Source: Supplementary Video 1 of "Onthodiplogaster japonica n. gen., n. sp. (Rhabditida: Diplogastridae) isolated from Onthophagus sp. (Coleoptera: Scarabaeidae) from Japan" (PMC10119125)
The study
The authors describe a nematode isolated from a dung beetle, covering its morphology and phylogeny, and test which foods it uses. Worms reared on E. coli OP50 were rinsed and placed on cultures of potential foods: another nematode (Acrobeloides sp.) or one of two fungi.

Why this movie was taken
It belongs to the feeding tests and shows a large adult female O. japonica offered Acrobeloides sp. on a plate seeded with E. coli OP50. Behaviour was observed under dissecting and light microscopes; this is a single-panel, close-up transmitted-light view. There are no fluorescent markers; the colours are not reporters. The larger worm, entering at upper left with its head near the centre right, is taken to be the O. japonica female, and the smaller one the Acrobeloides. The paper describes a stoma (mouth cavity) with movable teeth, followed by a pharynx with a median and a basal bulb. No clock or scale bar is visible; frame interval is not stated. Adult females measure 528–723 µm long and 24–42 µm wide.

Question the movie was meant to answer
How does the female behave towards the other nematode, and what do its mouth and pharynx do?

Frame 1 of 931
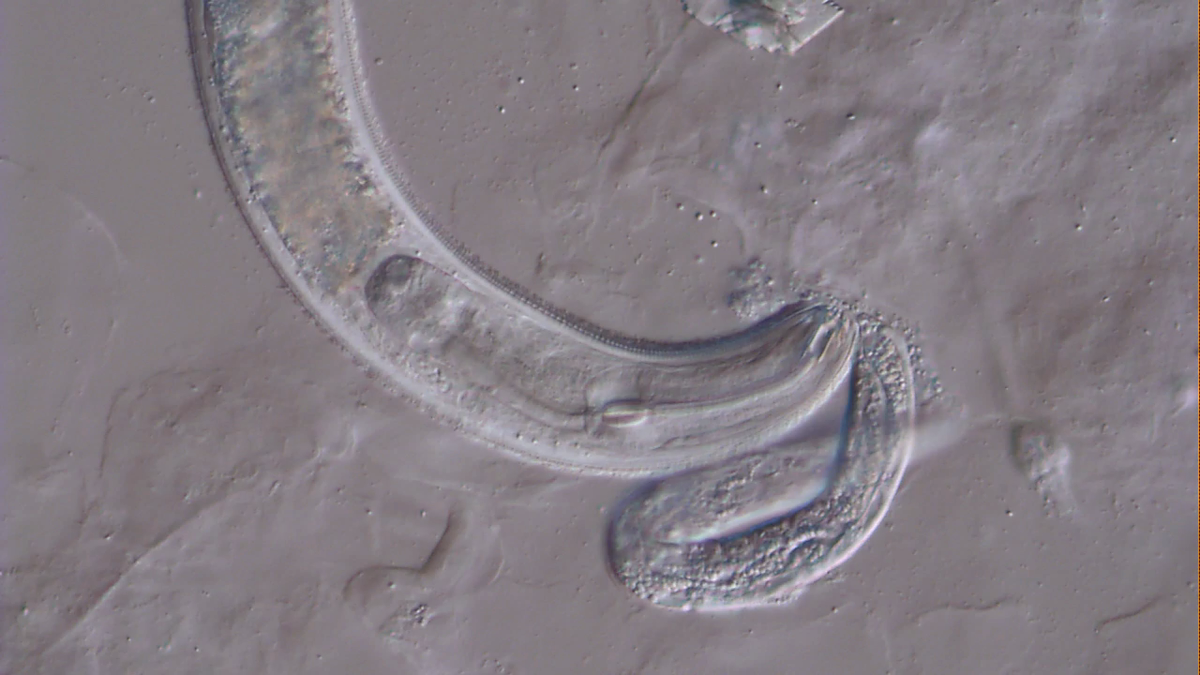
The predator is a diplogastrid female, whose feeding apparatus is a muscular tube behind a toothed mouth. In related diplogastrids, such as *Pristionchus*, pharyngeal muscle moves the teeth to cut prey cuticle. The anterior pharynx and median bulb then open their lumen to draw in fluid, and the largely glandular basal bulb, lacking a grinder, leads to the intestine. Prey must therefore be opened and its contents sucked out rather than crushed in the basal bulb. The test is whether this bacteria-reared female treats *Acrobeloides* as food.

She already has her mouth on it. Her lips are pressed to the smaller worm, with the refractile stoma walls converging at the contact, and the prey is bent back on itself beneath her head. Granules lie outside the body around her lips and resemble those packed inside the prey, so the prey's cuticle has probably been breached and its tissue is leaking; clumped bacteria are a less likely alternative. Most of the prey is still full of granular tissue, which suggests that much remains to be eaten. Her median bulb shows its cuticle-lined lumen as a bright spindle, and her intestine is full of granular material. One frame cannot show whether the teeth or bulb are moving, or whether the prey is alive.

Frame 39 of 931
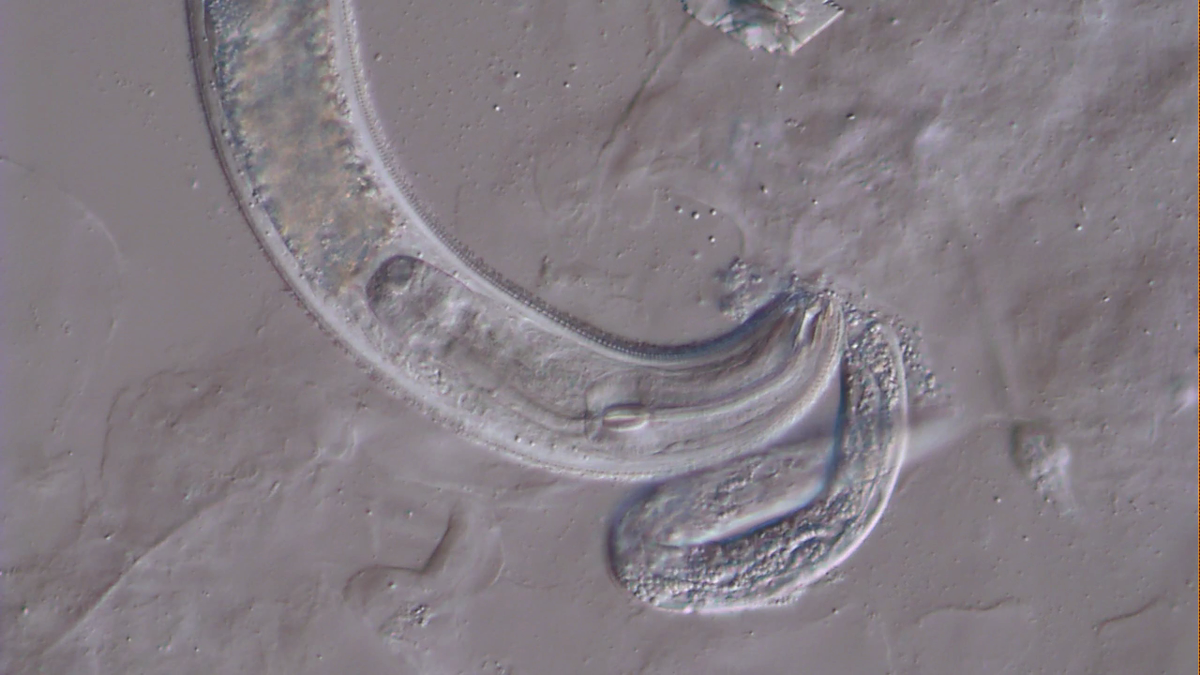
The female is now pumping: her anterior pharynx and median bulb open together, then close. The lumen starts as a thin line with a narrow spindle in the bulb. Midway through the interval it broadens into a bright double-edged channel from stoma to bulb, the spindle swells, and both then narrow again. In nematodes generally, radial pharyngeal muscle pulls the cuticle lining outward to create suction, and the lumen springs shut on relaxation, so this is probably an ingestion stroke. It is a single stroke: the bulb widens over about ten frames and shuts within about four. The basal bulb shows no comparable opening, consistent with a mainly glandular role.

Her head also draws back slightly, and the nearest arm of the prey shifts with it, so her lips are holding on. The bright space between her stoma walls narrows while the pump is open and returns once it has closed, so mouthparts and pump probably move together, though head tilt cannot be excluded from one stroke. The prey makes no clear movement of its own and has not visibly emptied, so any intake so far is small.

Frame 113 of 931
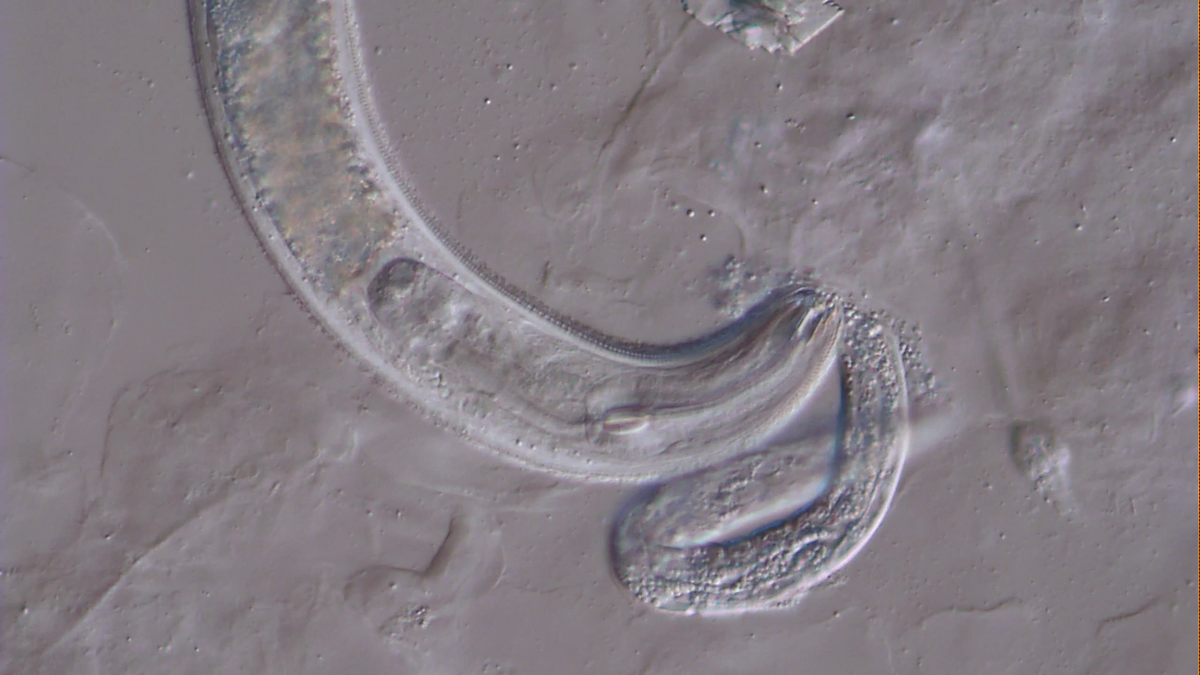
The female keeps her mouthhold and pumps again, so the earlier opening was not a one-off. Her anterior lumen and median-bulb spindle are narrow in most sampled moments. Late in the interval they widen together into a double-edged channel and a swollen oval, then are narrow again by the current frame. This repeat supports a suction stroke in which radial muscle opens both regions and relaxation lets the lining close. The pump seems to spend most of its time closed, although brief strokes could have been missed. The basal bulb again shows no matching opening.

Before that stroke, her stoma walls tilt and the bright space between them narrows, while her lips stay on the prey. She is probably working her mouthparts against the wound, but a slight head roll could look the same. The prey keeps its fold and granular contents and does not visibly struggle, which suggests that it is disabled or pinned and that each stroke removes little.

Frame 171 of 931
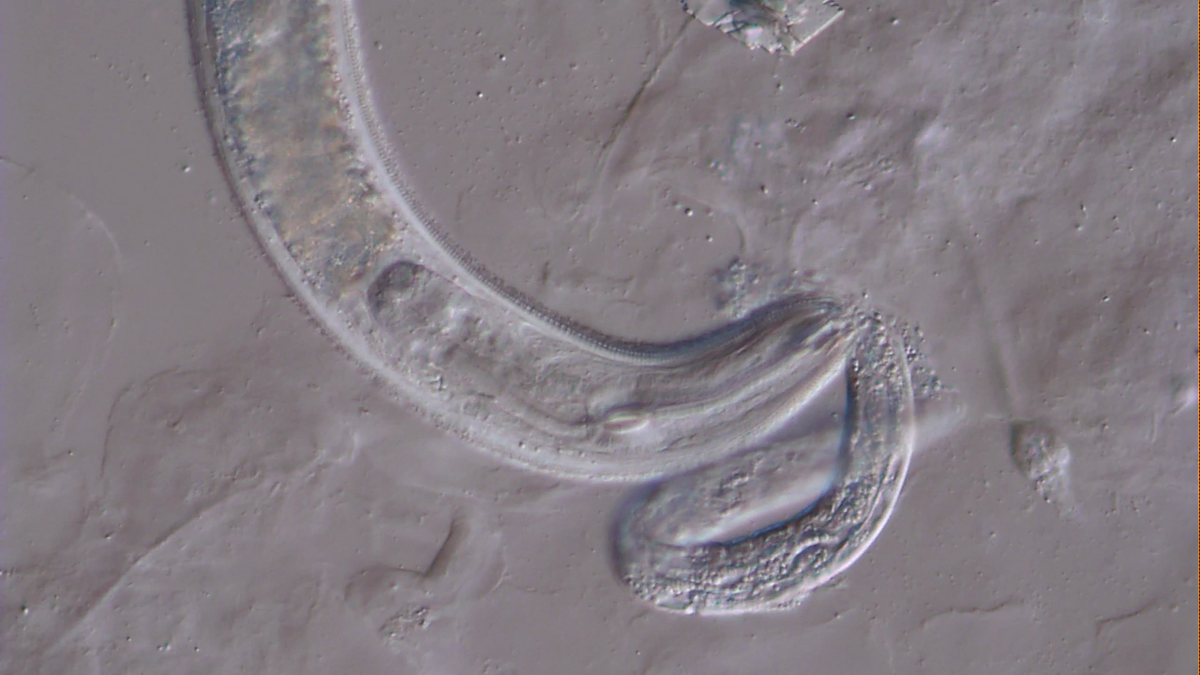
The female takes another suction stroke, then pushes her head further into the wound. Her anterior lumen and median-bulb spindle are narrow at first, open together once near mid-interval, and are narrow again soon after. That brief, coupled opening again fits radial muscle pulling the lining apart, followed by relaxation and closure. The basal bulb still shows no matching change.

After the stroke, her stoma walls slant progressively and the bright space between them nearly disappears, while her lip region becomes more drawn out and advances slightly against the prey, whose near arm bulges a little outward. She is probably bringing her mouthparts onto fresh tissue or widening the opening between strokes. A roll of the head, or the loss of focus on her body late in the interval, could also hide the stoma, so no tooth stroke can be claimed from its fading.

The prey's fold persists and granules still fill it, with no clear movement of its own, so repeated pumping has yet to empty it visibly.

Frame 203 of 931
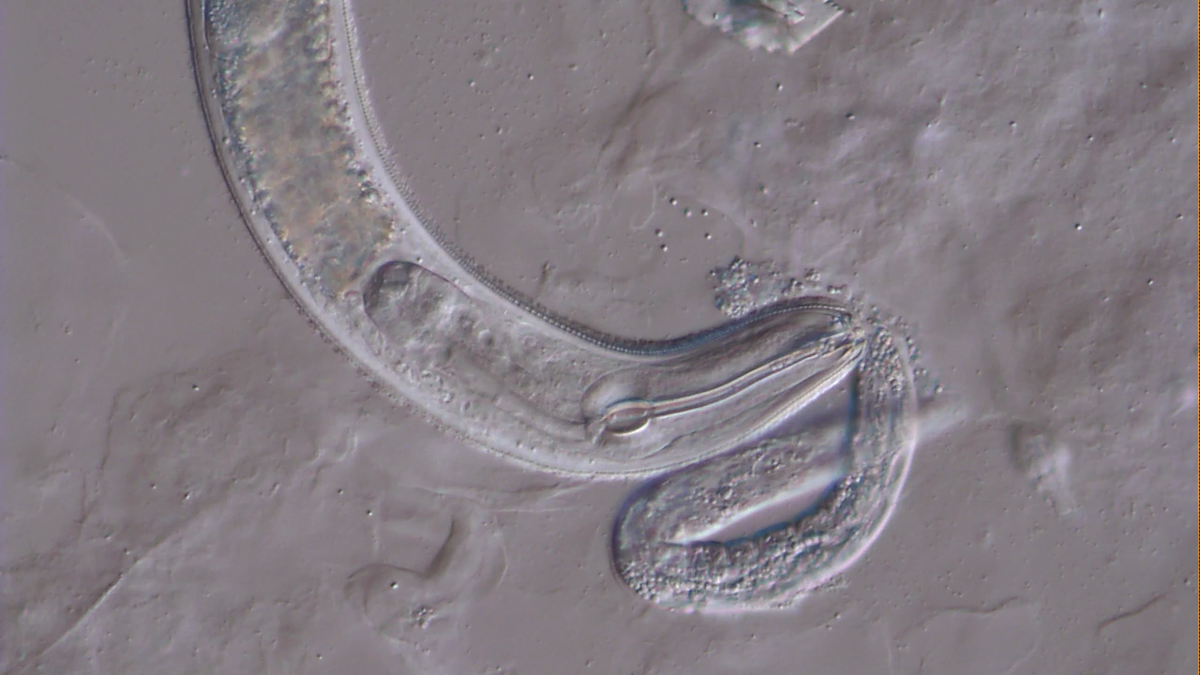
The female begins a larger suction stroke and draws granules into her mouth. Early in the interval her lumen is still closed, and the bright stoma space that had nearly vanished reappears near the lip tip. From about frame 183 her anterior lumen then parts into a double-edged channel and the median-bulb spindle swells into an oval. Focus shifts as the opening starts, but the bulb goes on widening after focus settles and is still open at the end, so radial muscle is probably pulling the lining apart and holding it there. This opening already lasts longer than the earlier ones.

As the pump opens, refractile granules like those in the prey crowd between her stoma walls, and by the end a small train lies in the front of the channel. A single bright body sits in the open bulb. This is the first visible intake, and it fits suction pulling loosened tissue from the wound.

The prey keeps its fold, its arm beside her mouth is still packed, and it makes no clear movement, so the amount taken so far is small.

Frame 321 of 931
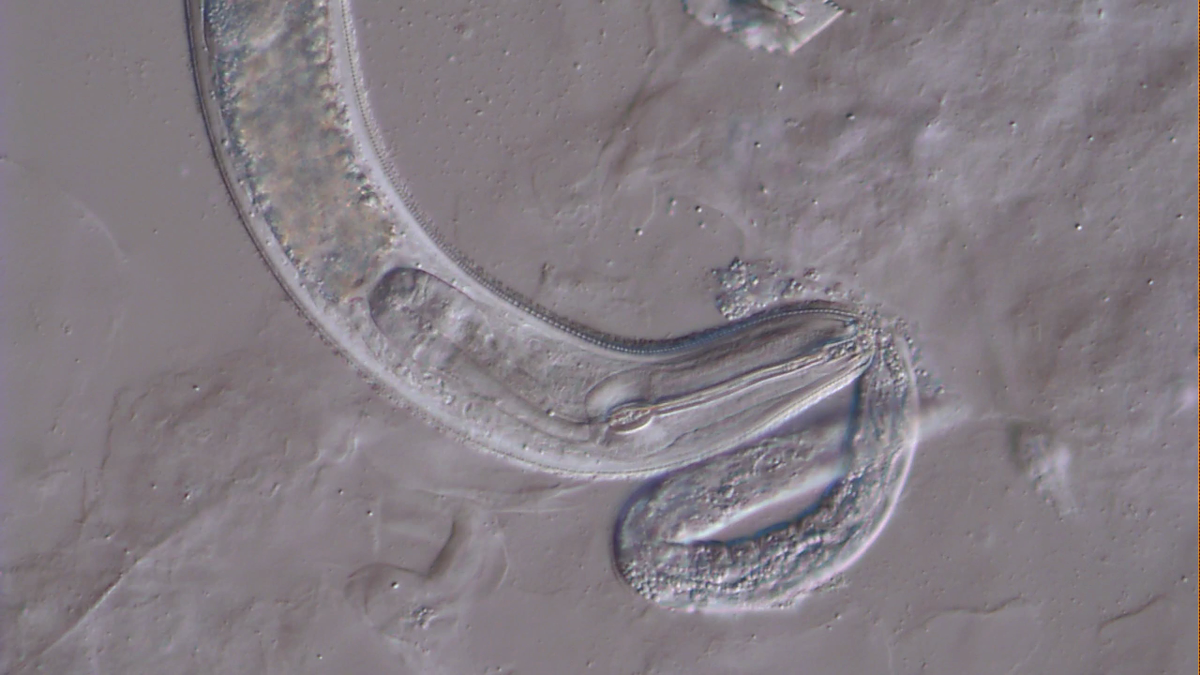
The female is now swallowing her prey, and the food passes beyond her median bulb. Her pump closes near frame 213, then opens and closes twice more, at about 219–249 and 258–304. While it is open, small refractile granules stream along the channel and collect in the bulb, as expected if radial muscle sucks in a slurry. When it closes, granules still in the channel are held in place and wait for the next opening.

Each of the last two closures also drives the load backward. Near frame 249 granules appear in the basal bulb, and from frame 305 a beaded train leaves the median bulb, runs down the isthmus and reaches the basal bulb within about eight frames, leaving one granule behind. The isthmus lumen shows as a bright line just as the bulb shuts, so it probably opens in opposite phase to take the load. Focus is steady throughout. The basal bulb shows no opening matched to the suction stroke, and arrival in the intestine is not resolved.

The prey's arm beside her mouth loses its packed granules between about frames 220 and 240, leaving a smooth wedge with a streak of granules at its edge, while the far fold stays full. Tissue next to the wound is being drained first. Her head edges slightly forward, keeping her lips on the wound.

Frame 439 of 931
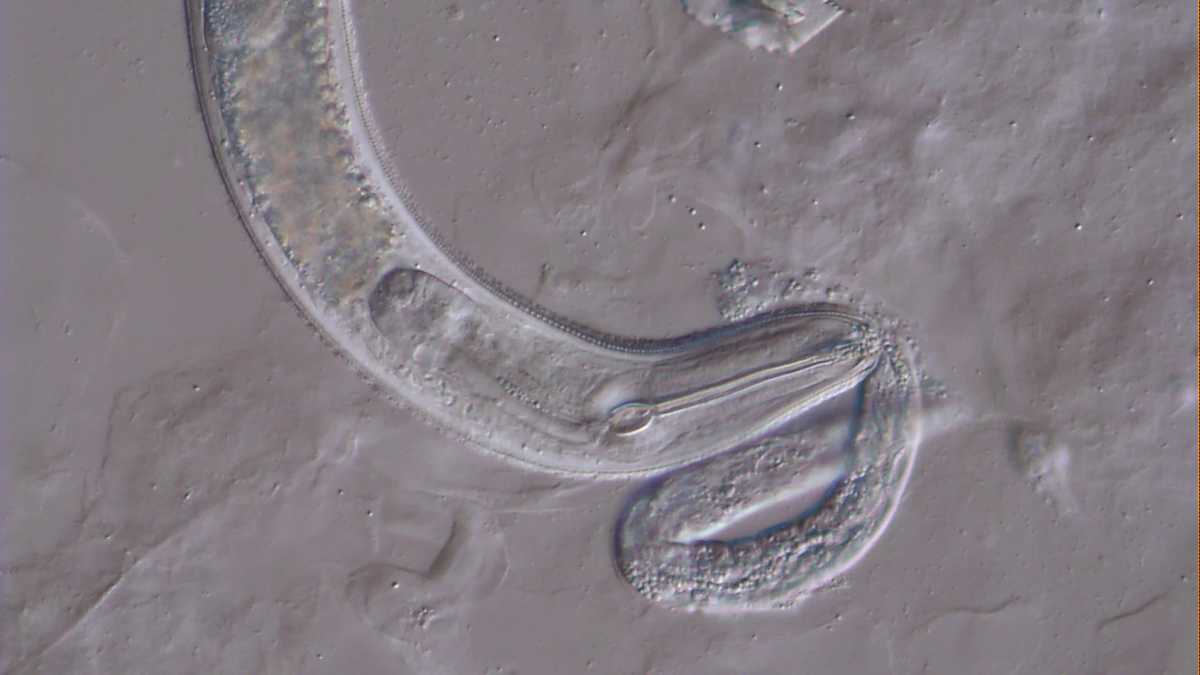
The female sends two more loads past her median bulb, one per closure. While the bulb is open it swells around a tight cluster of granules. As it closes near frames 353–361, part of the cluster slips into the isthmus and stops there as a beaded row. The row sits still through the next opening. When the bulb closes again near frames 401–409, further granules join and the whole row jumps backward toward the basal bulb, where it rests to the end. Granules delivered to the basal bulb by the previous load disappear from view with the first of these closures, probably carried on toward the intestine, although arrival there is not seen.

Suction and onward transport are therefore separate steps: the open phase fills the bulb, and closure with a brief opening of the isthmus empties it. In C. elegans, isthmus peristalsis likewise follows a pump and carries the bolus to the terminal bulb (PMC6499512).

She is now about 50 frames between closures, with the lumen open for most of each cycle. Her lips stay on the wound, and her stoma parts shift at each opening and closure, although no single tooth outline can be followed. The prey does not visibly struggle, and its far fold remains packed, so each load is small relative to the meal.

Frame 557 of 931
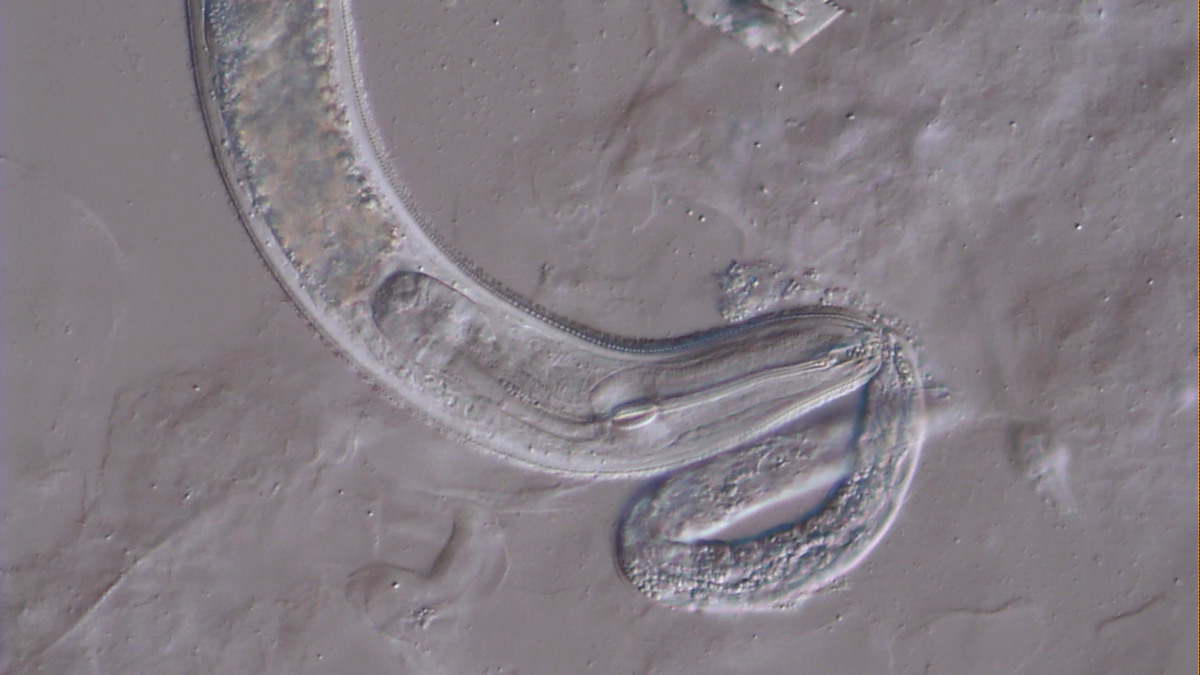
The female keeps cycling her pharyngeal pump, and its two parts still work together. The anterior channel and median-bulb lumen begin open around a small granular load and close near frame 469. They reopen partway between about 485 and 529, then shut and stay shut, ending with the bulb as a slim bright spindle. Opening is gradual and closure abrupt, which fits slow pulling by radial muscle followed by elastic return of the lining.

Her mouthparts move in step with this. Within a few frames of each closure an oblique refractile edge lengthens and sharpens in her stoma, near granules at the wound, and it shortens again as the pump opens. Focus is steady, so this is probably a tooth or stoma wall cycling with the pump. Her lips stay attached and edge slightly forward.

The beaded row behind the bulb keeps nearly the same place through both closures. It was delivered by an earlier closure, so it is food that has stalled, and these weaker loads carry too few granules to push it on. The prey makes no clear movement and its far fold stays packed, so feeding remains gradual.

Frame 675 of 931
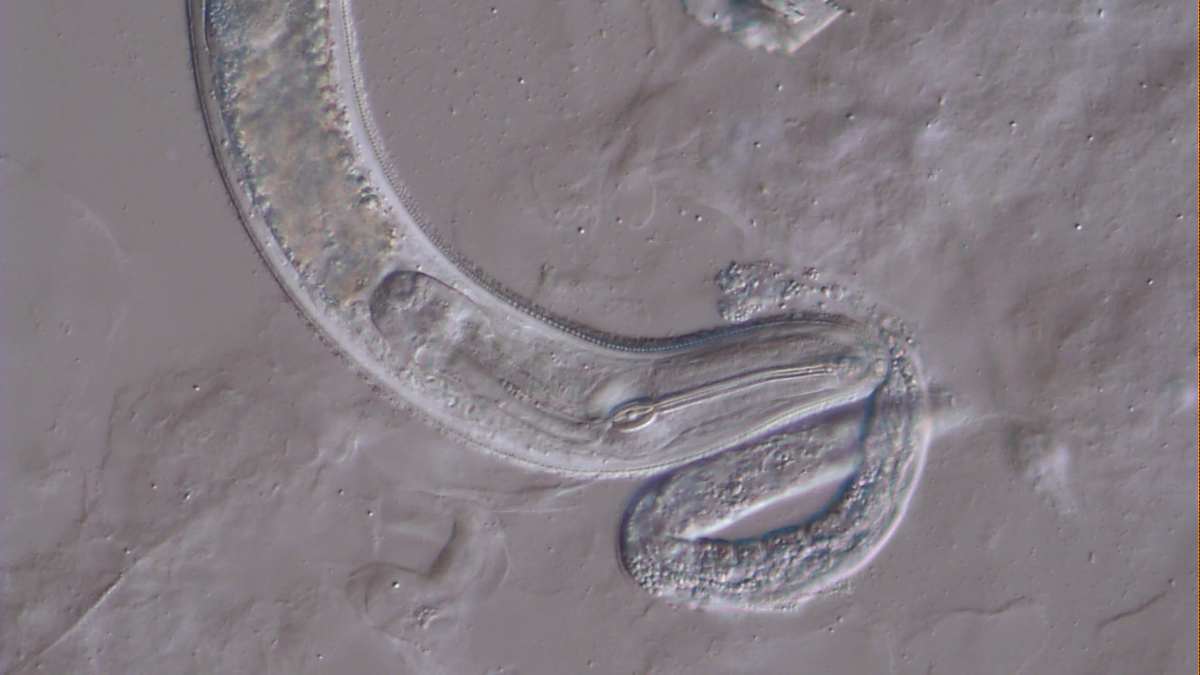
The female takes one suction stroke near the start, rests with her pump shut, and opens it again at the end. During each opening, the anterior channel becomes double-edged and the median-bulb lumen rounds from a slim spindle into an oval, as expected if radial muscle opens both parts together. Between the two the lumen stays closed without a break for about 65 frames. She has therefore shifted from almost continuous cycling to separate strokes with a long pause. The basal bulb shows no matching change.

In the first stroke the refractile edge in her stoma shortens as the pump opens and lengthens as it closes, so mouth and pump still move together. In the second her stoma edges nearly vanish, her lip end looks blunter and the prey's near arm bends slightly outward. She may be pressing or rolling her head against the wound, but her mouth also blurs while the bulb stays sharp, so this second change is not evidence for a tooth stroke.

The channel carries no obvious granule train now, and the prey's far fold remains full and shows no struggle. These openings may therefore be taking in mainly fluid or very little.

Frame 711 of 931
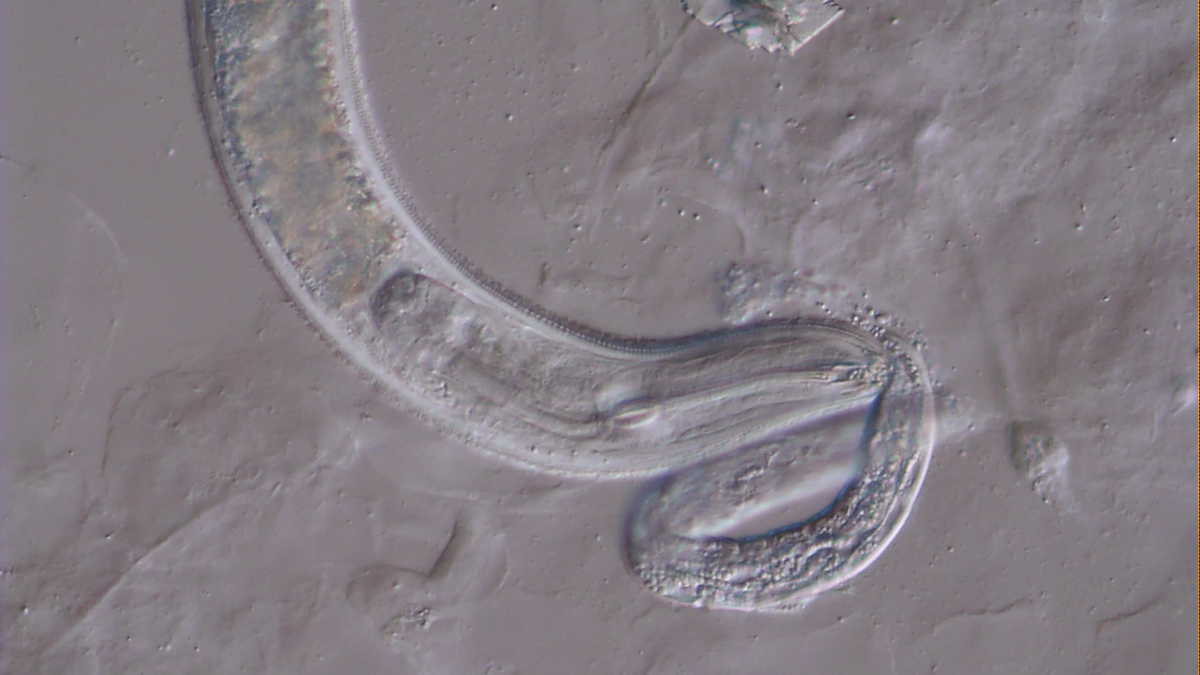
The female keeps her mouth on the wound, and her pump probably relaxes after one opening that lasts across at least two sampled moments. Her anterior channel is double-edged and her median-bulb lumen oval at first. Both then collapse together to a faint line and a slim bright spindle, and stay that way. Relaxing radial muscle would let the lining spring shut in this way, but the focal plane shifts during the closure and may exaggerate it.

As focus changes, her stoma's refractile edges return as converging wedges behind the lips, consistent with teeth or stoma walls. Their disappearance before may therefore have been largely optical, which weakens my reading that she was pressing or rolling her head. Once focus settles, the edges shift only slightly against the wound while the lumen stays narrow, so no tooth stroke can be claimed.

No granule train is evident in her channel. The prey remains folded, granule-filled and without visible struggle, so she shows no clear further intake here.

